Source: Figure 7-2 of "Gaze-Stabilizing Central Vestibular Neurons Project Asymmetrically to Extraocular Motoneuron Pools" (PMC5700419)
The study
The authors examine brainstem vestibular neurons that help stabilise gaze when the fish's body tilts, asking how their anatomy relates to their function. They trace axons, ablate neurons, activate them with light and model the circuit.

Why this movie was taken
It tests broad activation, using a driver line reported to express in all neurons, Et(E1b:Gal4-VP16)s1101t, with UAS channelrhodopsin-2 (ChR2-EYFP), a blue-light-gated cation channel. The fish is an atoh7 mutant lacking retinal ganglion cells, hence blind, so vision should not drive responses. It is immobilised in agar with the left eye freed; an optical fibre above the head delivers one 100 ms blue flash. The single greyscale view shows the left eye. The green square is tracking software's real-time estimate of eye rotation, not anatomy. Acquired at 200 Hz, played at 50 Hz, enlarged 4x (about 1.5 µm per displayed pixel). The caption says 4 s with the flash after 2 s; whether this is real or playback time is unclear. No clock or scale bar.

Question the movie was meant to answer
Does the eye move after the flash, and if so, in what direction and with what time course?

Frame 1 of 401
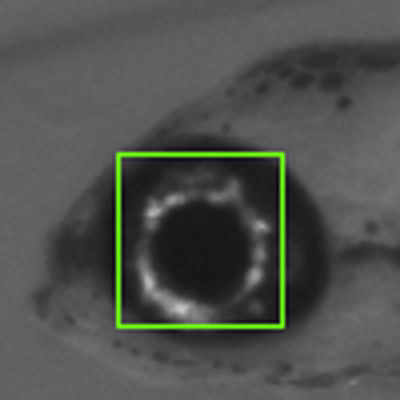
The left eye of this larval zebrafish is held at rest before stimulation, and the tracking square gives one upright reading of its orientation. Reflective iridophores in the iris form a patchy ring around the dark pupil, and their uneven pattern moves with the globe, so it can report torsion, rotation about the pupil's axis. Melanophores dot the dorsal head and give a fixed reference.

Six extraocular muscles position each eye, and the obliques and vertical recti supply its torsional and vertical movements. Normally, when the body pitches nose-up or nose-down, the utricular otolith organ excites brainstem vestibular neurons, whose axons cross to the oculomotor and trochlear motor pools, and the eyes counter-rotate to steady gaze.

Here the body is fixed, so tilt should supply no changing signal, and without retinal ganglion cells the eye cannot send visual input to the brain. Blue light should instead open ChR2 and depolarise neurons broadly, including vestibular neurons, motoneurons and probably inhibitory cells. Opposing muscles may therefore be recruited together. The test is whether their pulls cancel or leave a net rotation, and how quickly the eye returns as drive fades and the orbit's elastic tissues restore it.

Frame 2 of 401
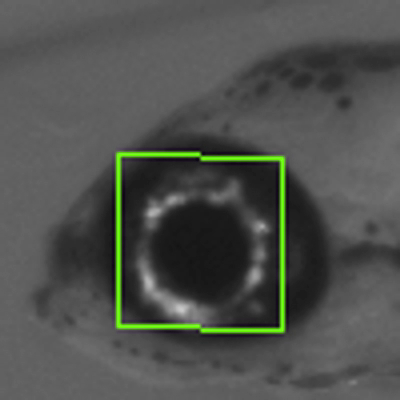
The eye stays at rest: its iridophores keep the same positions around the pupil and against the fixed head, so no torsion is visible. The tracker's square has tilted by a single pixel step, about a degree at most. With no matching shift in the iris pattern, that is best read as noise in the estimate, though a much smaller rotation can't be excluded.

Only about 5 to 10 ms separate these frames, depending on whether every acquired image was kept, so even a newly started muscle contraction might have moved the globe very little. This is still well before the stated flash time. The steady posture probably reflects balanced resting tone in opposing extraocular muscles together with passive orbital elasticity, but stillness alone can't separate the two. A flash response must clearly exceed this jitter and carry the iridophores with it.

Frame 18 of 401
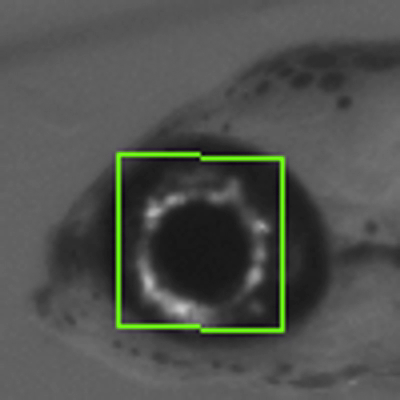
The eye holds its resting posture, with no saccade, torsion or slow drift over roughly 80 to 160 ms. The iridophore pattern keeps its place around the pupil, and the pupil keeps its place against the head melanophores, so neither rotation about the pupil's axis nor a nose-to-tail swing is visible.

That span is about as long as the coming flash, and in other work larval zebrafish muscles can complete most of a saccade in this time. The stillness therefore suggests that the motor pools are sending steady, balanced drive, or so little that orbital elasticity alone sets the position. With no visual input and no changing tilt, nothing obvious should disturb that balance.

The tracker's slight tilt holds throughout this interval, while any turning of the iris stays within about a tenth of a degree.

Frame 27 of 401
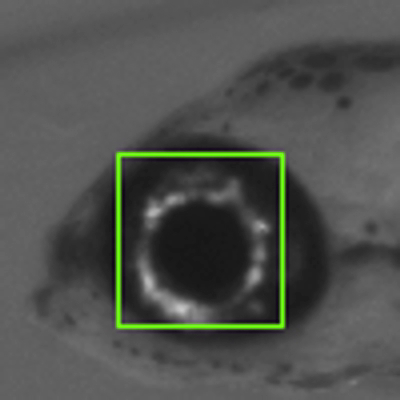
The eye stays at rest, and the extraocular muscles produce no visible torsion or gaze shift over these further 45 to 90 ms. The iridophores keep their spacing around the pupil, and the globe's rear margin keeps its place against the fixed head. The tracker's square returns to upright in a single step and stays there, yet the iris pattern turns by no more than about a tenth of a degree. A muscle pull or elastic relaxation big enough to matter should have carried the iridophores along, so the step most likely reflects an estimate sitting near a rounding threshold. Eye and head also shift together by less than half a micrometre, so a minute movement of the whole fish probably helps tip it over.

The slight tilt is therefore not a steady resting angle, and the baseline flickers by one step. Unchanged posture is what balanced or very low motor drive would give before ChR2 is activated, but it can't tell those two apart.

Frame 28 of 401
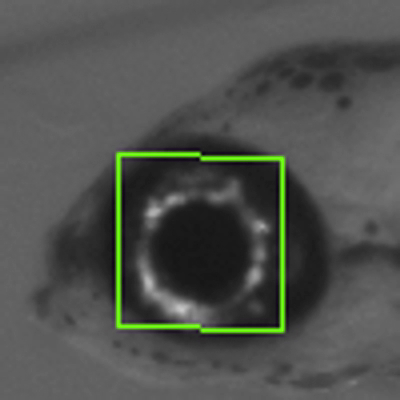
The eye remains at rest, with no sign of a new motor command: the iridophores keep their positions around the pupil, and the globe's rear margin stays fixed against the head while the tracker's square tilts back by one step. Only 5 to 10 ms have passed. A muscle pulling the globe through even a degree would have to build force against the viscous, elastic tissues of the orbit and would carry the iris with it. A complete one-step rotation between neighbouring frames, with the iris left behind, is therefore much better explained by the estimate crossing a rounding threshold than by a twitch, although sub-degree drift could still help push it across.

A flash-evoked response should instead carry the iridophores with it and clearly exceed one step.

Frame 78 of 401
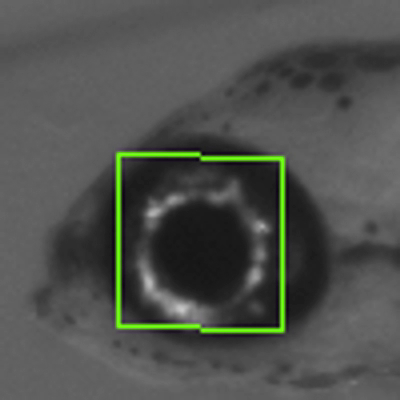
The eye holds its posture for another 250 to 500 ms, with no saccade, torsion or drift back toward a resting position. Each iridophore patch keeps its place around the pupil and against the fixed head. Had the motor pools been holding the eye off-centre with fading drive, orbital elasticity would have begun to pull it back. The stillness therefore fits either sustained, balanced drive or an eye already near its elastic rest point. It doesn't show that the circuit is silent: in other work, larvae often go several seconds between spontaneous saccades.

The imaging light, probably infrared, also causes no visible twitching through ChR2, so the neurons are apparently not being driven strongly before the blue flash. The tracker's one-step tilt persists here without any progressive rotation of the iris, giving a stable baseline for the coming response.

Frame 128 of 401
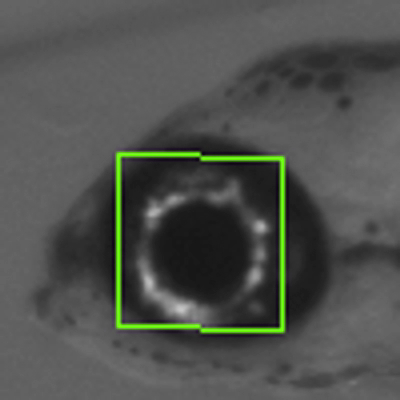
The eye is still holding its resting posture over another 250 to 500 ms, so the extraocular muscles are producing no resolvable net torque before the flash. The iridophores stay in place around the pupil, the globe's rear margin doesn't shift against the head, and the tracker's one-step tilt is constant throughout. One iridophore at the rear of the pupil glints slightly differently without moving. Its guanine platelets reflect according to angle, so a minute globe movement could do this, but so could a small focus change, and it is too slight to count as an eye movement.

My last note went too far in treating the stillness as evidence that neurons weren't strongly driven: steady drive to opposing muscles could also leave the eye still. What the baseline does show is that no spontaneous saccade or visible drift is under way that could be mistaken for the coming response.

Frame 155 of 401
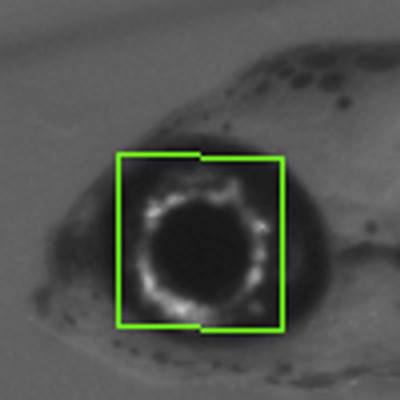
The eye still holds its resting posture, so opposing extraocular muscles remain balanced, or too weakly active to turn the globe visibly, over another 135 to 270 ms. The iridophores neither circle the pupil nor shift together, the globe's rear margin stays put against the head, and the tracker's estimate doesn't change.

The glint at the upper rear of the pupil, which I noted last time, has regained the short tail it also had in the first frames, while its neighbours hold their positions. A torsional pull would move them all in the same sense, so this is not torsion. A reflection that returns to an earlier shape is better read as fluctuation, from a minute change in focus, in how the image is sampled or in the globe's tilt, than as muscle action.

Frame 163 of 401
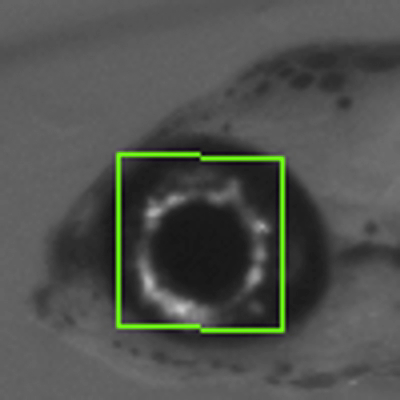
The eye stays at rest for another 40 to 80 ms, with its extraocular muscles producing no visible torsion or gaze shift. The iridophores hold their places around the pupil and the globe's rear margin keeps its place against the head. The tracker's square stood upright for several frames and then returned to its one-step tilt, but the iris turned by less than about a tenth of a degree in either direction. The eye and head each wander by less than half a micrometre meanwhile. That there-and-back step fits an estimate hovering near its threshold, nudged by a minute movement of the preparation, better than a muscle twitch and recovery.

The rear iridophore glint keeps its tail. If the flash falls at the movie's midpoint, it is still some tens of frames away, so this remains pre-stimulus baseline.

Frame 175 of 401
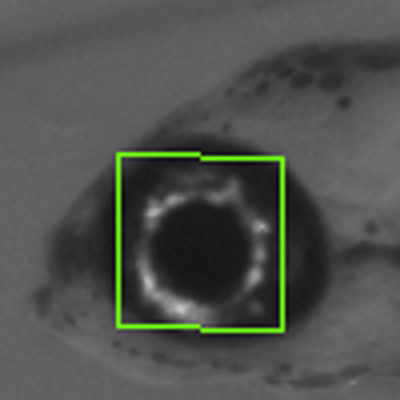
The eye is still at rest, and its extraocular muscles produce no visible torsion, gaze shift or drift over another 60 to 120 ms. The iridophores keep their places around the pupil, the globe's rear margin stays fixed against the head, and the tracker's one-step tilt holds without flickering.

The rear iridophore glint keeps its short tail and has not spread further, so whatever altered it is not an ongoing rotation. Eye and head still wander by up to about half a micrometre, more than in the quiet stretch earlier in the baseline. Larval hearts usually beat about two to three times a second, but these excursions show no such regular rhythm, so their source is uncertain: small body movements, vibration or settling in the agar are all possible. Such movement of the preparation could alter the glint without any pull on the eye. No ChR2-driven response is visible yet, as expected if the flash comes near the movie's midpoint.

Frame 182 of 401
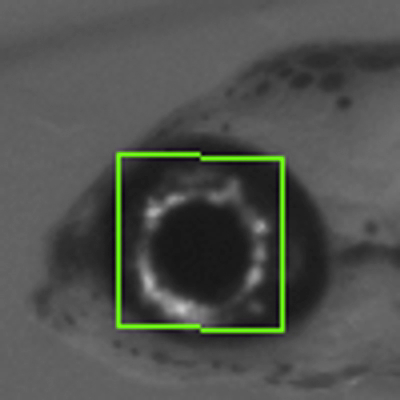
The eye stays at rest over another 35 to 70 ms, with its extraocular muscles producing no visible torsion or gaze shift. The iridophores keep their places around the pupil and the globe's rear margin keeps its place against the head, while the tracker's square stands upright for several frames and then steps back to its slight tilt with less than about a tenth of a degree of turning in the iris. Eye and head shift by up to half a micrometre as it does so, as in earlier flickers.

The rear iridophore glint has lost most of its tail and is nearly round again. It waxes and wanes while neighbouring iridophores stay put, which fits fluctuating reflection, focus or tiny movement of the preparation better than a sustained tilt of the globe. There is still no sign of a ChR2-driven motor command, and an eye this steady just before the expected midpoint flash should make even a small coordinated rotation recognisable.

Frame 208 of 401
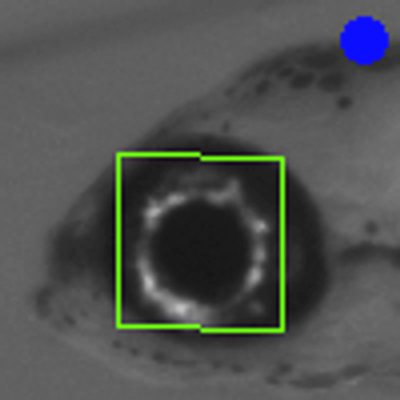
The flash command has begun, and blue light has probably just reached the brain, but the extraocular muscles have not yet visibly turned the eye. The flash marker over the head has been on for about 40 ms at 5 ms per frame. Only in the last two frames, however, does tissue at the back of the head, nearest the brain, brighten in a single step while the surrounding water and the iris do not change. Nothing moves with that step, so it probably reports the light itself, as leaked excitation or fluorescence. By that measure the neurons have been lit for only about 5 to 10 ms.

The iridophores keep their places around the pupil and against the head melanophores. The tracker's square stands upright early in the marked period and then returns to its one-step tilt, no more than its baseline flicker. The rear glint's tail has returned, but that had already happened before the marker, so it is not a response.

In zebrafish lateral-line neurons driven through ChR2 in hair cells, first spikes come about 11 ms after light onset [PMC4008597]; motoneurons holding ChR2 themselves could fire sooner. The stillness therefore probably means that spikes and muscle force are only now beginning, rather than that opposing muscles are cancelling.

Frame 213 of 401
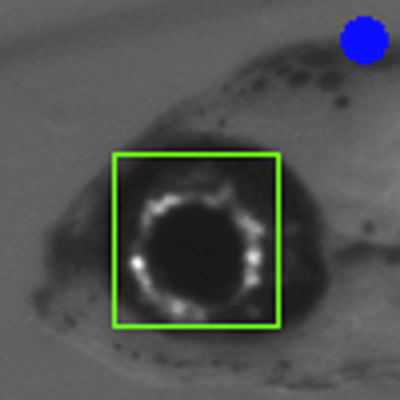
The flash is now moving the fish: about 10 ms after the light visibly reaches the head, and within one frame of the last view, the globe jumps in its orbit and the whole head jerks in the agar. The head melanophores shift by about 6 micrometres, first up and then toward the snout, while the pupil moves further snoutward than they do and the globe's rear margin barely follows. Iridophores at the front edge and rear of the iris brighten abruptly while others dim. Since their platelets reflect by angle, this suggests an out-of-plane tilt, probably toward the nose, more than torsion.

The tracker's jump of about 25 degrees and return to upright is not a rotation of that size: the iris pattern turns by at most 2 or 3 degrees the same way, part of it shared with the head, and its changed reflections make even that uncertain. The tracker probably lost its match as the glints changed.

So short a delay leaves little time for long chains of neurons, so directly lit motoneurons, or cells one or two synapses before them, probably start the movement. Broad ChR2 drive probably recruits several eye muscles together, whose torsional pulls largely cancel, as well as trunk muscles that would jerk the head. Co-contraction retracting the globe could look similar.

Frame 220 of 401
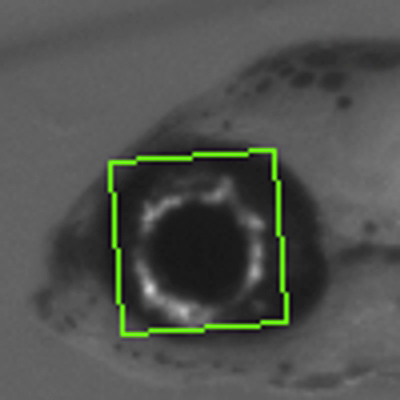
The eye now begins a true torsional rotation, reaching about 4 degrees from its resting angle: its upper pole turns toward the snout and its front edge downward. Iridophores behind the pupil rise, those below move rearward and those at the upper front move down, while the head turns by only about 1 degree. The turn is detectable within a frame of the last view, creeps to about 2 degrees over 25 ms and then doubles in the last 10 ms. The tracker follows it to the same angle. The glint jumping down the front edge is one iridophore dimming as another brightens, so it overstates the turn.

My last note's idea that torsional pulls largely cancel now holds only for the early jerk. That jerk is partly reversing, with head and pupil easing rearward, as net torque appears. In other work, superior oblique and inferior rectus rotate the eye downward [PMC11578587], as in the reflex to a nose-up tilt. Their drive probably now exceeds their antagonists'. The marker has gone after 20 frames, which matches a 100 ms flash at 5 ms per frame, yet the back of the head is still bright, so light is probably still reaching the neurons. The torque is thus building under illumination, and need not be unmasked by fading co-contraction.

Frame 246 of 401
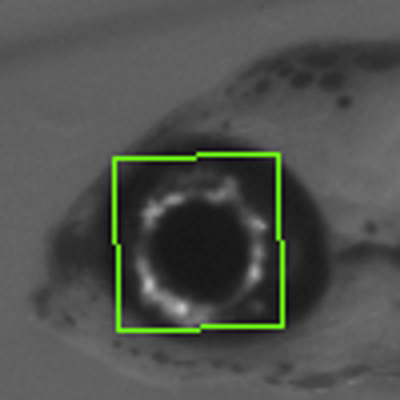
The eye completes its brief nose-down torsion and springs most of the way back as drive to its muscles falls. Rotation rises to nearly 6 degrees within about 15 ms, just as the brightened tissue at the back of the head dims in a single step and the light therefore probably ends. It holds there for about 20 ms, then drops to about 2 degrees over the next 35 to 40 ms. From there it only creeps, and the eye still lies about 1.2 degrees nose-down of its resting angle. The tracker agrees: its final one-step tilt is opposite to the usual baseline tilt. The iridophores confirm the reversal, with those on the front edge rising and those behind the pupil dropping, while the head melanophores turn little. The pupil also eases rearward, as if the earlier retraction or out-of-plane tilt were relaxing.

In other neurons, ChR2 closes within tens of milliseconds of light-off, so the brief plateau and rapid fall fit firing that collapses as the channels shut, followed by elastic recoil, though antagonist activity could speed it. The slower remainder could be creeping orbital tissue or a little residual drive; this view cannot tell them apart. With torque peaking at light-off, the unmasking by decaying co-contraction I suggested is not required.

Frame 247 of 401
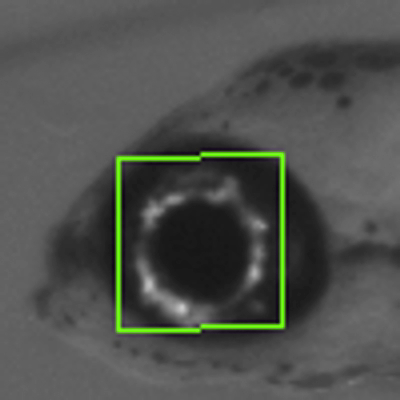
The eye is nearly still after its rapid recoil, with no sign that the extraocular muscles are producing a second movement in these roughly 5 ms. It still lies about 1 degree nose-down of its resting angle: the iridophores behind the pupil sit slightly high, while the head melanophores hold still. The tracker's square loses the step along its front and rear sides but keeps it along the top and bottom, a sub-degree change toward upright from the nose-down side. The iris turns by only about a tenth of a degree, which is in the recovery's direction but too little to judge in one frame.

About 235 ms after the flash marker appeared, and 200 ms after light visibly reached the head, torsional drive is therefore either balanced again or too weak to move the eye quickly. The stillness can't tell silent motor pools from restored resting tone, and one frame is too short to decide whether the remaining offset is held or slowly relaxing.

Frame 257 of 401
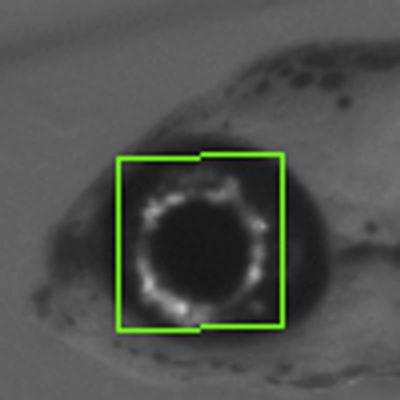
The eye creeps back toward its resting angle over these 50 ms rather than staying fixed. Its nose-down offset shrinks from about 1.1 to 0.6 degrees while the pupil eases rearward by less than half a micrometre. The head keeps its angle, so the globe itself is turning in the orbit. The tracker's steps are too coarse to follow this and its estimate doesn't change.

A slow tail after a fast recoil is what viscous, elastic orbital tissue would give, and it supports the last trace of recoil I raised before. Slowly fading firing in the downward-rotating motor pools could look the same. In other neurons, ChR2 current has largely decayed this long after light-off, roughly 175 ms here, so passive tissue seems somewhat more likely. No second torsion or rebound the other way appears, giving no sign that the broad activation left recurrent or rebound firing strong and unbalanced enough to turn the eye. Balanced activity could still be present unseen.

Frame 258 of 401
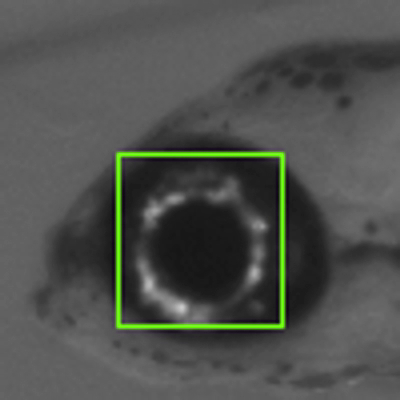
The eye continues its slow return, though too little happens in these roughly 5 ms to see directly: it lies about half a degree nose-down, and the iridophores, globe margin and head melanophores all look still. The tracker's square loses its remaining sub-degree offset and stands fully upright. That step is small enough to be rounding by itself, but it comes 55 ms after the first one and in the same direction, as expected when a slowly shrinking offset crosses the tracker's thresholds one after another.

In this preparation the usual estimate before the flash was a slight tilt beyond upright, so an upright square means the eye is close to its starting angle without having quite reached it. Neither further creep nor a halt here would by itself indicate renewed neural drive.

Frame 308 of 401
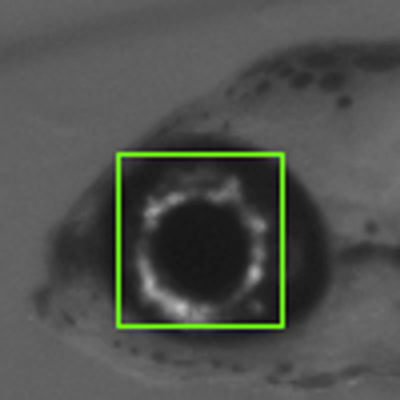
The eye finishes its slow return early in this 250 ms and then rests, with its extraocular muscles producing no saccade or second torsion. Its nose-down offset shrinks from about half a degree to about 0.3 degrees in the first 50 to 100 ms and then stops changing. Over the same period the pupil eases rearward by a fraction of a micrometre and the head settles slightly downward in the agar, part of the recovery from the jerk. About half a second after the flash marker appeared, broad ChR2 activation has therefore left no delayed eye movement. This fits a drive that ended with the light, though weak or balanced firing could still continue unseen.

The tracker remains upright, one step nose-down of its usual baseline, which agrees with the iris stopping just short of its starting angle. A small shift in resting tone or in how the globe sits in the orbit could leave it there. The upper rear iridophore dims gradually without moving, perhaps from a minute out-of-plane tilt or focus change.

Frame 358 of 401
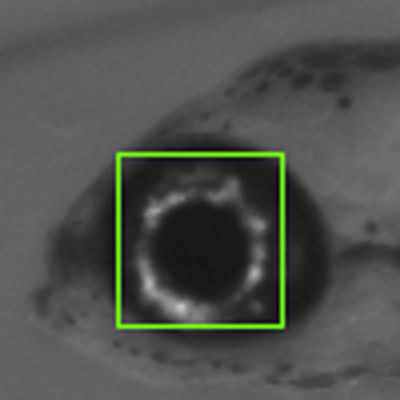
The eye stays at rest for another 250 ms, with its extraocular muscles producing no saccade, renewed torsion or drift. The iridophores keep their positions around the pupil while the globe's rear margin holds still, and the upper rear iridophore shows no further dimming. About 0.8 s after the flash marker appeared, the response therefore remains the early jerk, one brief torsion and its recoil. Any firing that outlasted the light must be too weak or too balanced to turn the eye.

The tracker stays upright and the iris stays about 0.4 degrees nose-down of its pre-flash angle, with no sign of continuing recovery. That offset exceeds the baseline scatter of about a tenth of a degree, so a small shift in resting position is more plausible than rounding. Changed reflections and a globe displaced by about a micrometre could still bias so small an angle, and nothing here shows whether muscle tone or orbital tissue caused it.

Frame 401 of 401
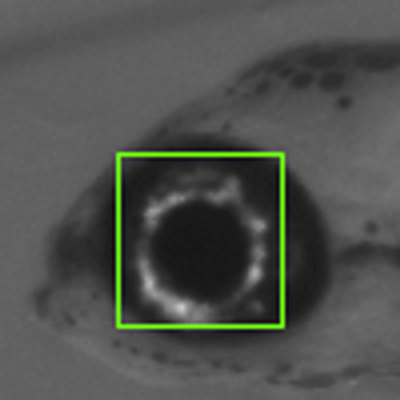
The eye stays at rest for a final 215 ms or so, and its extraocular muscles produce no saccade, second torsion or visible drift. The iridophores keep their positions around the pupil, the globe's rear margin holds still, and the tracker stays upright. The eye ends about 0.4 degrees nose-down of its starting angle, without further creep; whether tone, orbital tissue or a slightly displaced globe accounts for that remains open.

About a second after the flash marker appeared, the whole response remains an early jerk, then nearly 6 degrees of nose-down torsion peaking as the light ended, a fast recoil to about 2 degrees and a slower tail of about 100 to 150 ms. Broad ChR2 activation therefore did not cancel completely across opposing muscles, but it left almost no held eye position. The brief pull probably reflects unequal recruitment or strength of the torsional muscles. It cannot be credited to vestibular neurons specifically, since motoneurons and other cells were probably driven too, and one flash in one fish cannot show how repeatable the direction is.

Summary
Six extraocular muscles set eye position, and vestibular neurons normally drive them through the oculomotor and trochlear motor pools to counter body tilt. For about 1 s before the flash, this blind fish's eye stayed still to within about a tenth of a degree. Times assume 5 ms per frame, which fits the 200 Hz acquisition and the flash marker's 20 frames but not the caption's 4 s read as real time.

The marker and the light may not coincide. Tissue at the back of the head brightens abruptly 35 ms after the marker appears and dims abruptly 15 frames (75 ms) later, probably reporting when light really reached the brain. Head and globe jerk about 10 ms after that brightening. Torsion then turns the eye's front edge down, reaching nearly 6 degrees as the light ends and holding there for about 20 ms. It falls to about 2 degrees in 35 to 40 ms, then more slowly, with a time constant near 60 ms, to about 0.4 degrees from its starting angle. No second movement follows in the remaining 0.6 s or so.

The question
Yes, the eye moves after the flash. Its main rotation is nose-down torsion, the direction that would compensate for a nose-up body tilt. Frames 207–213 show the light arriving and then the jerk, where the tracker's 25-degree jump is not real rotation. Frame 220 shows torsion carrying the iridophores, and frame 246 shows it mostly reversed but still about 1.2 degrees nose-down. Frames 247–258 show that residue shrinking, and frame 401 shows an eye near, but perhaps not exactly at, its starting angle.

The movie answers direction clearly for this trial. The order and frame counts of the time course are also clear, but absolute latency is not, because the marker and the tissue brightening disagree: the first movement comes about 45 ms after one and 10 ms after the other. One flash cannot establish repeatability, and broad expression cannot identify the responsible neurons.

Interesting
1. The globe and head jerk before clear torsion appears, about two frames after light visibly reaches the head. Directly lit motoneurons may co-contract the eye muscles and retract the globe before unequal torque emerges, or trunk movement may displace it. I am fairly sure of the sequence, moderately sure of the short delay and unsure of the cause. A photodiode record of the light, imaging from above, and trunk muscles silenced or selected extraocular muscle nerves cut would help separate these.

2. Recovery has a fast phase and a small, slow tail. Slow orbital elasticity or residual motor drive could explain the tail. I am sure of the tail, but less sure of the final 0.4-degree offset, since the globe also ends slightly displaced. Repeated flashes, compared with direct stimulation of motoneurons or muscle, would test it.

3. Broad activation yields a directional pull instead of cancelling, and the pull is brief. In the paper's companion movie, where ChR2 is driven in vestibular neurons, the eye turns the same way by a similar 6.6 degrees, but takes roughly 250 to 300 ms to fall by half and is still over 1 degree off after 2 s. Eyes-down pathways may thus dominate in both, while inhibitory cells or antagonist muscles cut the response short here. That is a guess: these are single trials in different fish, whose expression and light dose may differ. Varying light placement, recording both motor pools and ablating candidate vestibular neurons would distinguish these.

